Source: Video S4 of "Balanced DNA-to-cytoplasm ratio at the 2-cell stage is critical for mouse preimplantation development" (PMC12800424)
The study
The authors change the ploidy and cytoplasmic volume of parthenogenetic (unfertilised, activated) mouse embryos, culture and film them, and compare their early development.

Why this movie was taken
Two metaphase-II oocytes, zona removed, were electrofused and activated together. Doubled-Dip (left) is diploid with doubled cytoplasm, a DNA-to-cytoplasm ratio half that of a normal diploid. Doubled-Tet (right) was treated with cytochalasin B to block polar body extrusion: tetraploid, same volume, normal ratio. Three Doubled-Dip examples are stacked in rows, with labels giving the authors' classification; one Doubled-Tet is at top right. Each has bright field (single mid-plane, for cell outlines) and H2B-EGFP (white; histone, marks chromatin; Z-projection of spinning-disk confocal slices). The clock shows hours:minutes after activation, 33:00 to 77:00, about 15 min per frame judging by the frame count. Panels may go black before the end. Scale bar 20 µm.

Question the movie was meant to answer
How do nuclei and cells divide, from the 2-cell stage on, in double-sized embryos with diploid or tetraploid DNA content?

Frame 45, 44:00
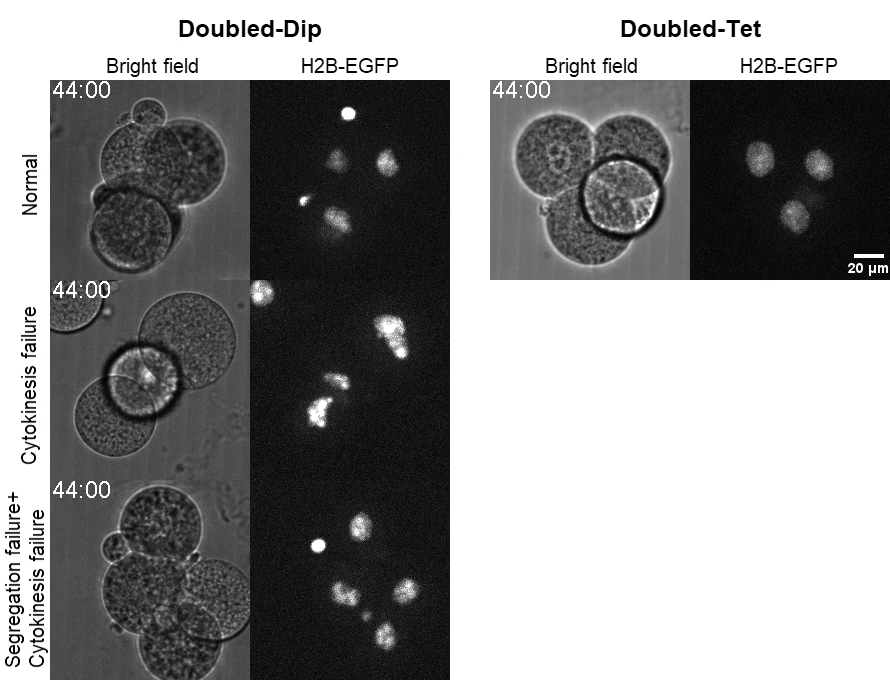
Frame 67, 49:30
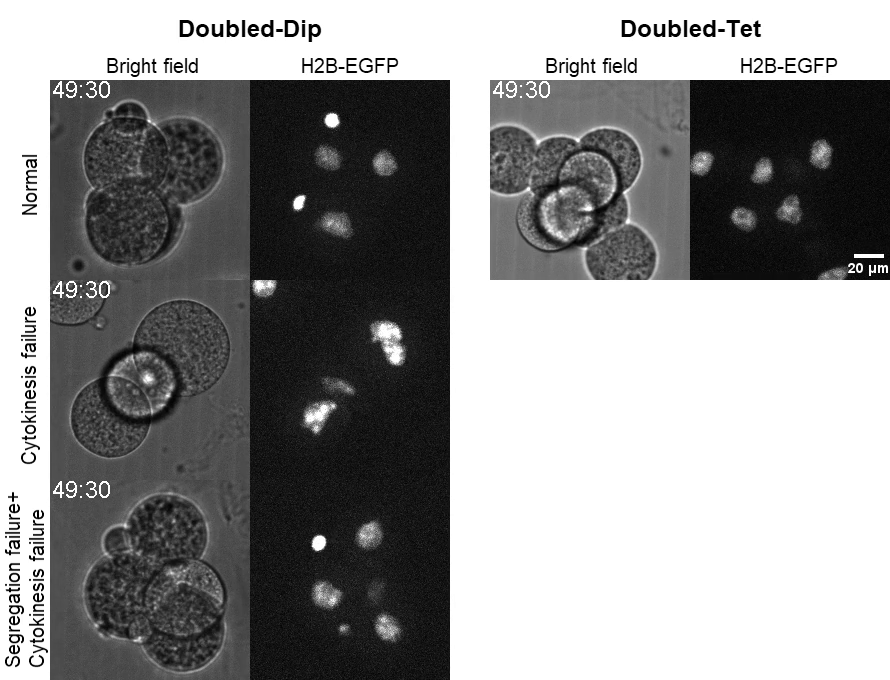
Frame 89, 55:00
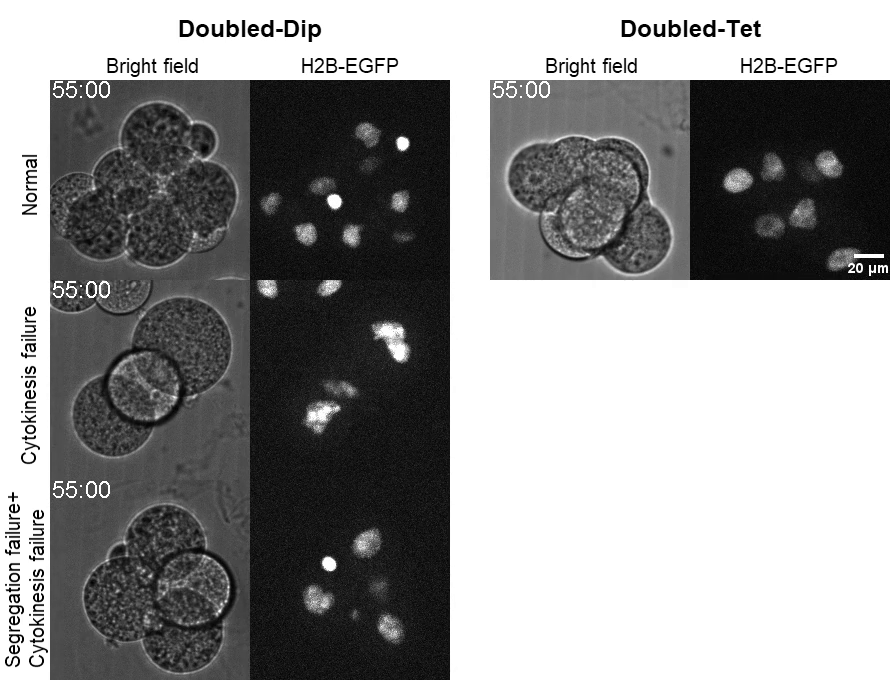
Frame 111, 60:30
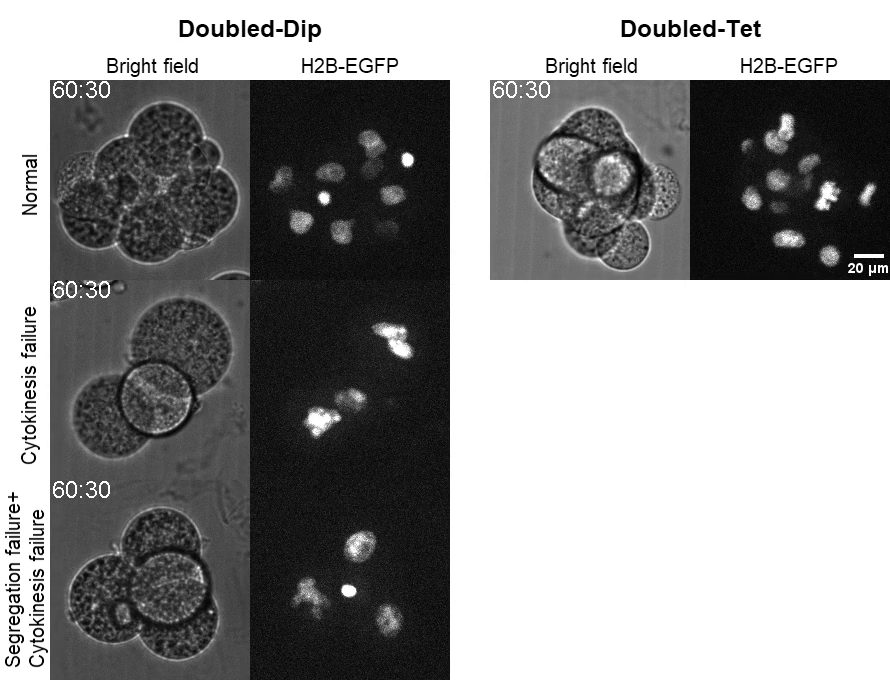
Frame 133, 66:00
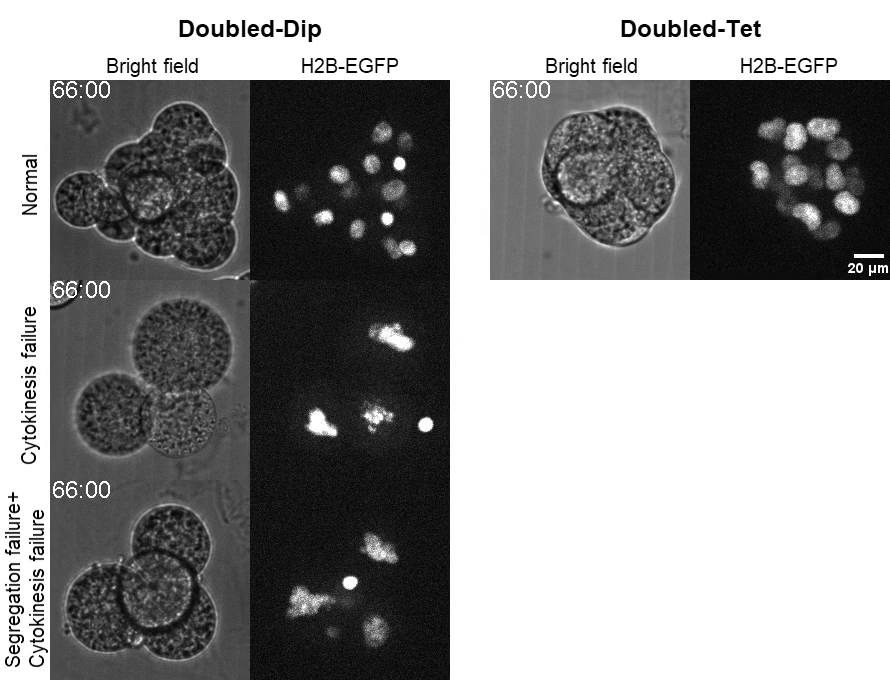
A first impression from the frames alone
Third mitoses that fail follow much longer interphases than those that succeed. Seen: the bottom embryo's failing cells condense at 57:45 and 61:30, about 17 and 21 h after division near 40:30. The middle embryo's right cell condenses near 64:45, about 22 h after its 43:00 cleavage. In the top embryo intervals of about 11-14 h precede normal divisions. Inference: trouble may begin before the spindle forms, for example as slow replication, replication stress or inadequate genome activation, with mitotic failure as a consequence. A purely geometric spindle or cortex fault would not require the earlier delay.

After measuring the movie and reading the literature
Three failed cell divisions followed long waits
In oversized diploid mouse embryos, 3 of 3 cells seen to fail their third division had waited 17 to 22 hours against about 12 for 4 of 4 that succeeded, but the failures come from two slow embryos and the successes from one, and failed second divisions do not follow the rule.

The test this claim most needs, interphase length against outcome in many unselected embryos, cannot be run on these movies. Its nearest substitute, timing of second mitosis, came out mixed. The cause is therefore untested.

The timing itself is real. In the bottom Doubled-Dip embryo the upper 2-cell blastomere enters anaphase at 40:15. Its daughters condense at about 57:30-57:45 and 61:30, after 17.3 and 21.3 h. In the middle embryo, anaphase at 42:15 is followed by condensation of the right daughter at 64:30-64:45, about 22.3 h later. Nuclear area drops abruptly each time and none of the three cells divides lastingly. Four of four scored cells in the top embryo took about 11.8-12.8 h, or 10.5-14 h however sisters are paired, and divided. Three Doubled-Tet cells took about 12 h.

The comparison is two embryos against one. In the two slow embryos, six of six scorable cells were late or did not enter mitosis; a seventh was out of focus. Embryo identity thus explains the data as well as cell-level interphase length does, and the panels were selected to show classes.

Several measurements oppose a simple rule. The earliest of six Doubled-Dip cells to enter second mitosis is the one that fails cytokinesis. In mmc7 two failing cells enter 3-4 h before two normal ones. In mmc2 and mmc8 failing cells are later. So failures are late in two movies and early in two. Also, the bottom embryo entered second mitosis no later than the normal one, so its delay appeared only afterwards.

The paper reports the group-level picture: low-ratio embryos enter second mitosis late, stay in it longer, and often fail the second or third. It proposes insufficient products of 2-cell genome activation and found few gammaH2AX foci in 2-cell haploids. In the parts I read, it gives no third-interphase lengths and sorts no interphase length by outcome. The nearest outside paper opened links a slightly longer third cycle to aneuploidy in human blastocysts, with poor prediction.

I lean to a shared embryo-level deficit slowing the cycle and weakening mitosis in parallel (inference, about 45%). Damage from the previous mitosis and replication trouble both remain open. What is new is small: three failing against four succeeding cells. The authors' third-mitosis cells in Fig 4F could settle it, with embryo included as a factor.

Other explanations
1. Replication or checkpoint trouble in interphase CAUSES failure (first reader). For: delay precedes condensation in 3 of 3 cells. Against: gammaH2AX foci rare in 2-cell haploids (4-cell stage and Doubled-Dip untested); at second mitosis the earliest of 6 Doubled-Dip cells is the one that fails cytokinesis. ~15%.

2. Damage from the preceding mitosis (aneuploidy, deformed nuclei) causes both. For: bottom-left nucleus reforms bilobed; fits a delay that appears only after second mitosis. Against: parents of 3 of 3 failing cells cleaved; bottom-upper has a rounder nucleus. Ploidy untested. ~20%.

3. Culture, light or individual embryo quality. For: slowness affects whole embryos. Against: Doubled-Tet thrives, but n=1. ~12%.

4. Selected examples and chance: no cell-level relation. For: one embryo per class, mixed second-mitosis result. ~8%.

A geometric spindle/cortex fault is not excluded: it could coexist with a separate delay.

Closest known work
NEAREST: PMC12800424 (source, opened). Same: low-ratio embryos are delayed and often fail mitosis; insufficient genome activation proposed. Differs: timing only for second cycle, by embryo type. LEFT AS NEW: third-interphase length differs between failing and succeeding cells, 3 vs 4 cells, confounded by embryo.

PMC12477988 (opened in passages): human blastocysts, third-cycle interval cc3 median 11.7 h euploid vs 13.3 h aneuploid; poor predictor. Same direction; differs in species, size of effect and endpoint (later ploidy).

PMC6972754 (opened in passages): mouse H2B imaging of segregation errors; my keywords found no interphase-length test.

Abstract openings only: PMC5484709 (human haploid parthenotes fail cytokinesis); PMC8920892 (slow replication forks in totipotent mouse cells).

Knoblochova et al., cited by the source, not opened: SHORTENED 2-cell stage gives later genome fragmentation, the opposite direction.

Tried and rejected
Rejected artefacts: repeated frames (none flagged); focus drift as the cause of condensation in the 3 failing nuclei (shape plus abrupt area loss). The bottom-left trace stops at 58:30 when chromatin disperses, so its exit is by eye. Many nuclei saturate, so DNA content was not measured.

Measurements AGAINST the reading:
- Main movie, second mitosis: the only failing cell (middle-upper, condensed by 35:00) is the earliest of 6 Doubled-Dip cells.
- mmc7: 2 failing cells ~33:25-34:10, 2 normal ~37:10-37:55.
- Bottom embryo's second mitosis was no later than the top embryo's.
- Fig S4C spread is by group, unsorted by outcome.
Measurements FOR:
- mmc2: failing cells of the cytokinesis panel ~39:35-40:20, normal ~35:50-37:35.
- mmc8: 1 failing cell by 44:50, 1 normal by 37:20.
- Middle-left parent was the latest second mitosis (41:00) and its right daughter later failed.
Conclusion: 'late entry predicts failure' rejected as a general rule.

